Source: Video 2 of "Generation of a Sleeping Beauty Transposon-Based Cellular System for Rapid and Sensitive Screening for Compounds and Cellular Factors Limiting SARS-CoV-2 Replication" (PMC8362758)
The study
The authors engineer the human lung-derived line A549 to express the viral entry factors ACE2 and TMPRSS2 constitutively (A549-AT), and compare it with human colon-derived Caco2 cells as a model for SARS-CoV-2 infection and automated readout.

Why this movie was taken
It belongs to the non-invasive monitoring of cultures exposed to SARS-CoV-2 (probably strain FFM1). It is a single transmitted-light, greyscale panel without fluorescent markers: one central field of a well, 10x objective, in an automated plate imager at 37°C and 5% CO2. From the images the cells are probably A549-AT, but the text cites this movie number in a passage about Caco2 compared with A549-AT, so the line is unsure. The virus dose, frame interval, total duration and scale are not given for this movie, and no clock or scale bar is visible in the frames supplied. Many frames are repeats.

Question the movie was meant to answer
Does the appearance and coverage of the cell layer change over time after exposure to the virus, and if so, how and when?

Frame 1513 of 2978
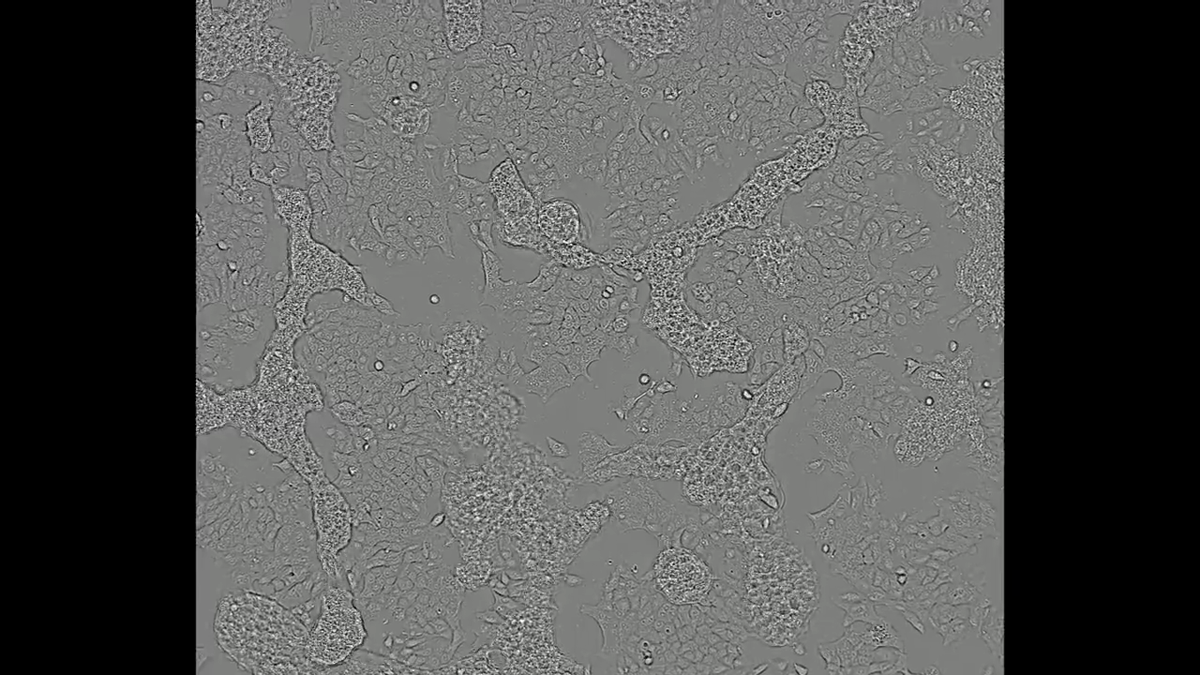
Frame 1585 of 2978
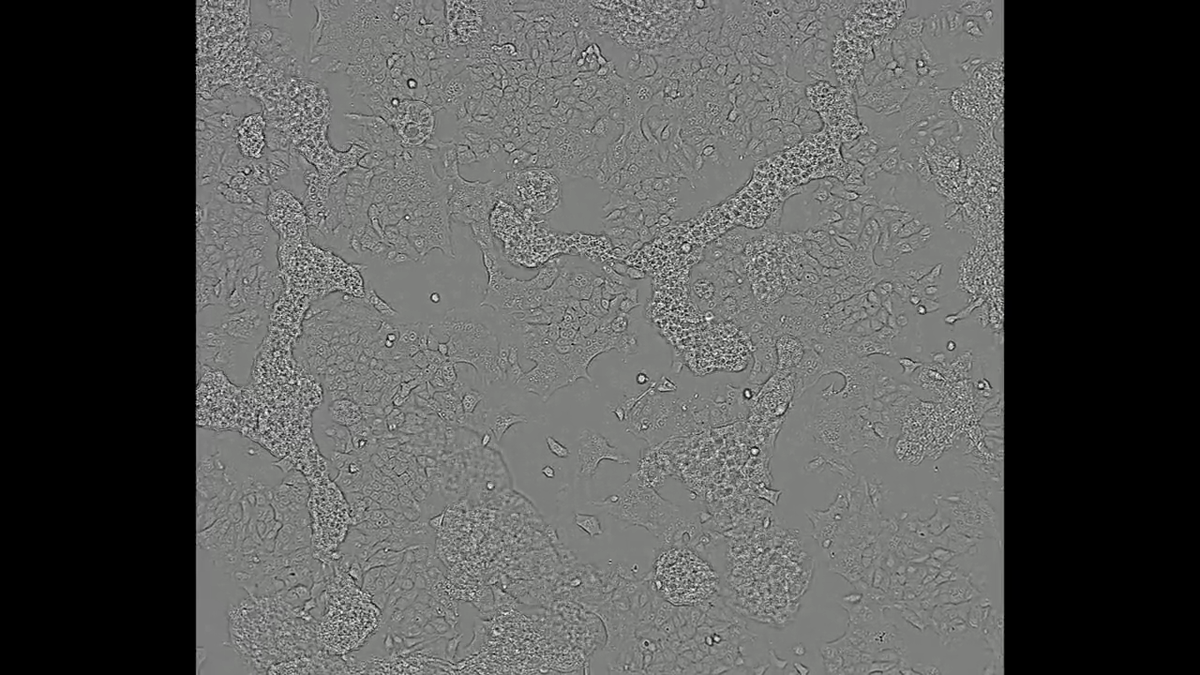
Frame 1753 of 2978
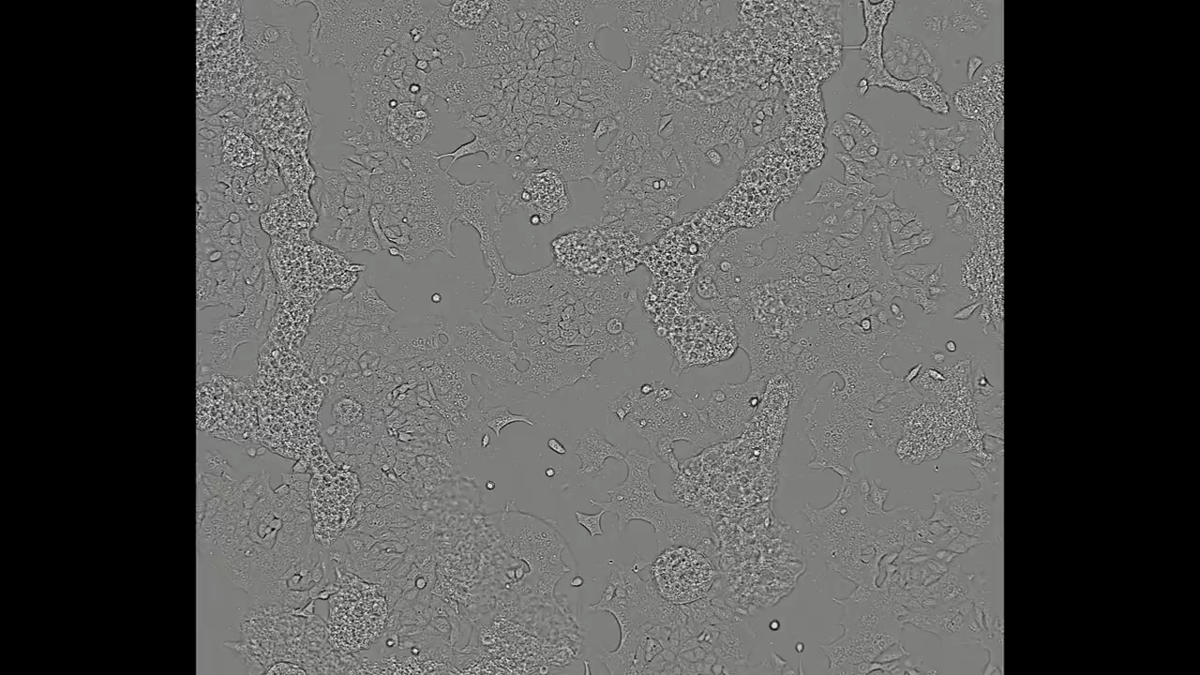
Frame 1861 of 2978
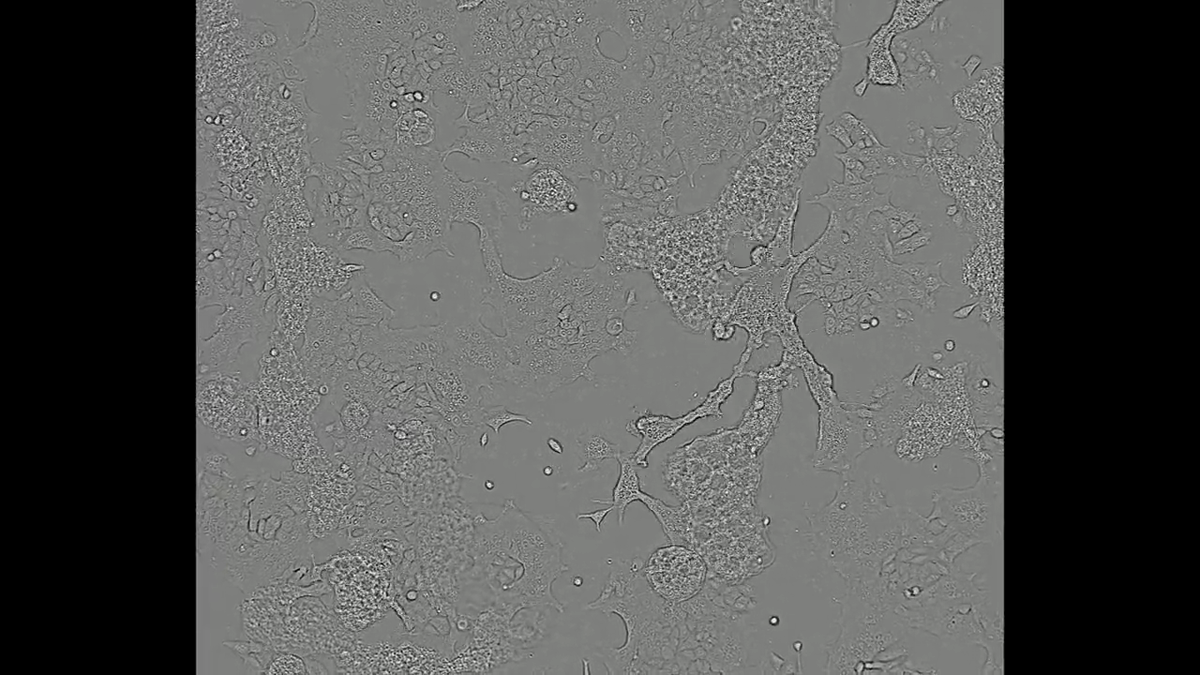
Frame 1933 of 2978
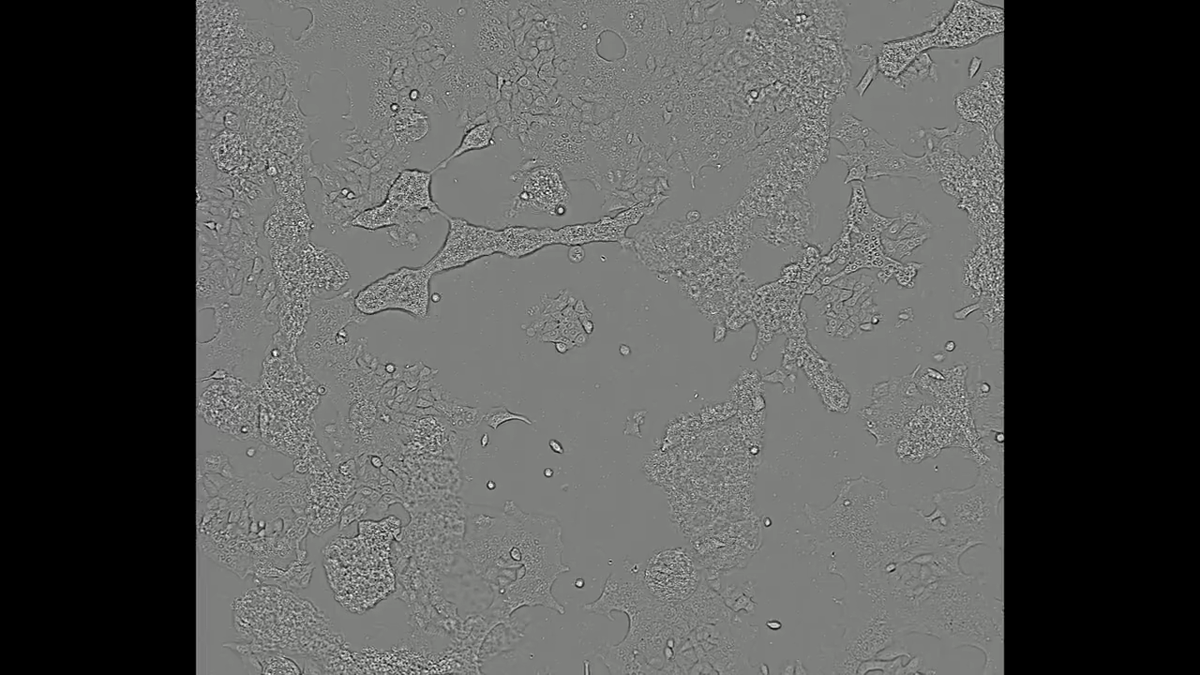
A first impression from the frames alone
Loss of contrast travels through connected fused cytoplasm and reaches a severed arm late. Seen: the left band fades from its upper part to its lowest lobe within about 30 frames while nearby cells stay crisp. The central band then fades from the top downward, the hub follows, and the arm separated by a snapped bridge stays sharp for about 25 frames longer. Established: syncytia made by spike and ACE2 can die lytically in other work. Inference: a death signal, a membrane rupture or an ion wave may pass through shared cytoplasm, so that many nuclei share one death. An ordered front with a delay across a break is more specific than ordinary asynchronous cytopathic effect.

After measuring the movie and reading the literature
Fused infected cells collapse piece by piece
Giant cells formed in SARS-CoV-2-infected cultures lose their sharp outline one piece at a time; in 2 of 6 pieces timed the loss clearly ran from one end to the other, and in 3 of 3 separations noticed the far piece stayed sharp longer.

The test that would decide this, a membrane-impermeant dye with bridges cut well before collapse, cannot be run on these movies. What follows is about timing, not cause.

SARS-CoV-2-infected cultures form large branching syncytia that pull together and then lose their outline. The first reader proposed that this loss travels through connected cytoplasm and reaches a cut-off arm late. I timed the loss of local contrast in six structures.

The loss is real. In the left band contrast falls by about a third and stays low, while neighbouring cells and debris in the same frames stay sharp. The measure also reacts to movement: 6 of 15 positions on a moving strand and 10 of 51 in a control row passed threshold.

Clear end-to-end order appears in 2 of 6 structures. The left band falls from about frame 1770 at the top to 1785 at the lowest lobe, though with a flat middle and more scatter in a first fit. One band in Video_1 falls left to right from 827 to 841, with half its positions measurable. Hub and leg show weak order. The central body, arm and lower mass show none or none that can be resolved. Instead the centre goes in steps: body, then lower lobe and hub, then arm and mass.

The arm was late, by 25-34 frames after the hub, and its strand to the hub broke between 1886 and 1891. But it fell with the mass it touched, and part of its signal is displacement. Two other separations, judged by eye, also left a sharp piece: one at 1481-1486 and one in Video_1. That is 3 of 3 noticed, not a census. Against protection by cutting, bridges broke at about the time of collapse. Against conduction, the hub was broadly joined to the body and still waited about 20 frames.

I favour collapse by compartment, probably membrane failure, at about 60%. Spread through shared cytoplasm stays possible at about 20%, and mechanical release at 15%.

The source paper attributes the changes to syncytia and lysis; Figure 5 gives well averages and stills, and the supplement text adds nothing on order. The nearest paper opened, PMC8384103, already shows rupture of spike/ACE2 syncytia by gasdermin-dependent death. What may be added is the piecewise timing in two infected movies; Video_3 could not test it.

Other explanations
1. Real spread of a death signal or rupture through shared cytoplasm: about 20%. For: 2 of 6 structures ordered, in two movies. Against: 4 of 6 without clear order; broad connection with a delay. Not tested by any reporter.
2. Mechanical release: retraction, tearing or lifting flattens or blurs the structure: about 15%. For: strong retraction beforehand, blur in dying masses, arm displaced at collapse. Against: left band keeps its place as it pales.
3. Focus, codec or display artefact as the whole cause: about 5%. Against: neighbours and debris stay sharp in the same frames, and the change lasts.
Within the best explanation, a gradient in age of fusion can give apparent end-to-end order; it is not separable from spread with these data.

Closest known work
PMC8384103, opened, nearest: spike/ACE2 syncytia grow and finally rupture, with LDH release, by caspase-9/GSDME pyroptosis. Same: abrupt death of syncytia. Differs: no live virus in that system; its text gives no spatial order or bridge effect; its movie was not seen, so order there is not excluded. Left as new: only the piecewise timing, with end-to-end order in 2 of 6 structures and delay in 3 of 3 noticed separations.
PMC11166935, passages read: label-free imaging of infected U2OS-ACE2 to syncytia and death; the passages concern organelles.
PMC11947162, listing only: ferroptosis spreads through membrane contacts between separate cells and stops when contacts are disrupted; no virus mentioned.
PMC13503882 and PMC13440254, listings only: reviews of spreading ferroptosis.

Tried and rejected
Constant-speed front: rejected for the central body (r = -0.09) and untestable in the left band. Whole-movie time maps: the gradients in Video_1 before frame 800 are retraction edges, so the maps are not used. One script gave no output and was rerun. Repeats every 6 frames were assumed and not borne out. Upper-right Video_1: no clear front. Permutation p values not used as proof.

